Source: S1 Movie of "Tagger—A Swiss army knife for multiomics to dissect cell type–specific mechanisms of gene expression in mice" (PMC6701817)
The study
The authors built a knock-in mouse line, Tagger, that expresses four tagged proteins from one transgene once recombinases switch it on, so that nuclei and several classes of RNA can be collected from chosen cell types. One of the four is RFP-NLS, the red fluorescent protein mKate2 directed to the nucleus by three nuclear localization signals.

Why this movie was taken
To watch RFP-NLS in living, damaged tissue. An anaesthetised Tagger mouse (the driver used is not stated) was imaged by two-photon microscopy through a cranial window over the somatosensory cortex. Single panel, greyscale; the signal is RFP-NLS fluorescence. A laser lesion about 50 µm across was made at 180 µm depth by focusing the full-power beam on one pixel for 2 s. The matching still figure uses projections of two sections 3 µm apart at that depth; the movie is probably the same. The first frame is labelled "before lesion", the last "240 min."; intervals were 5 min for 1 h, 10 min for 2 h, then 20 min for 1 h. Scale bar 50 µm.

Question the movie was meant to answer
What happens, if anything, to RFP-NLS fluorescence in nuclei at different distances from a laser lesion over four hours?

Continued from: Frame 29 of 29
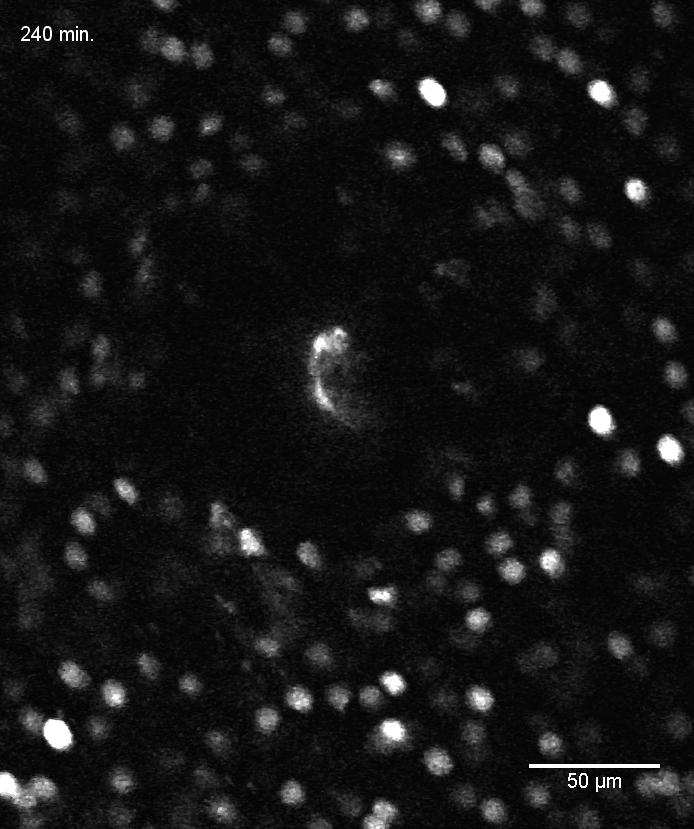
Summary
Recombined cortical cells concentrate RFP-NLS by nuclear import and hold it behind an intact envelope, so compact nuclear signal reports a largely preserved nucleus. Before injury, labelled nuclei filled the field. In the first image after the lesion (0 min), RFP-NLS had vanished from nearly all nuclei within about 40 µm, fast enough for rupture, heat denaturation or bleaching. A probably heat-coagulated, autofluorescent arc lay at the centre and later faded slowly.

The tissue then swelled, probably as injured cells took up water. Nuclei that began 60–95 µm away were displaced by about 8–9 µm, nearly all by 10 min, and became oval around the lesion. Those that began closer were still moving at 20 min and ended about 14 µm out. Expansion continued very slowly and had not visibly reversed by 240 min.

Border nuclei dimmed, then partly regained brightness between 5 and 20 min while becoming smaller, a compaction that lessened with distance. One body near the lesion swelled and became diffuse at about 20–35 min, one condensed nucleus broke up from about 150 min, and a few others broadened after 200 min. No labelled nuclei repopulated the core, although two close to its edge kept a faint trace of signal.

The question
The movie answers partly. Spatially, it is clear: frames 1 and 2 show near-complete loss within about 40 µm and a partly dimmed ring outside it, widest above the lesion. By frames 6–10 much of that ring had regained signal, except above the lesion. At roughly 50–80 µm, many nuclei had shrunk to nearly half their starting area by frame 10, while nuclei beyond 115 µm kept over 90%, and a few were broader or ragged by frame 29. Beyond about 100 µm, most kept their signal through frame 29. Frames 4, 10, 18 and 29 show no advancing front of loss.

The mechanism is not resolved. A thin section, moving tissue, field-wide brightness drift and no second marker leave rupture, leakage, bleaching and depth change hard to separate, and one animal gives no measure of variability.

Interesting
1. Neighbouring border nuclei about 65 µm from the lesion condensed in the first 20–40 min, then diverged: one fragmented from about 150 min and by 240 min had lost about half its 40-min signal, while two others broadened after 200 min with most of their signal intact. Injured neuronal cell lines can recover from nuclear condensation (PMC10329692), so this could be death in one cell and recovery, or delayed failure, in its neighbours. The shape changes are fairly certain, their meaning is not. Full z-stacks with a DNA dye and a membrane-impermeant death dye would distinguish these.

2. Displaced nuclei kept their new positions, and many kept their oval shapes, for four hours. Persistent oedema, a clot or lasting deformation could explain this. After laser microhaemorrhages, displaced dendrites began to relax only after a day (PMC3197572), but red cells there stopped spreading within about 30 s, so bleeding alone fits the slower swelling here less well. I am confident of the displacement, less of its cause. Extracellular-space and vascular-leak dyes, osmotherapy, or aquaporin-4 loss could test it.

3. Dimmed nuclei behaved differently by side: those to the left recovered most of their signal within 20 min, while several above and up-left stayed at about 20–60% of their starting level. The recovery suggests that depth or blocked light caused much of the dimming. The lasting part could be the same, or real reporter loss, and my confidence in loss is low. A second, constitutive nuclear label imaged in depth, with a sublethal bleaching control, would help.

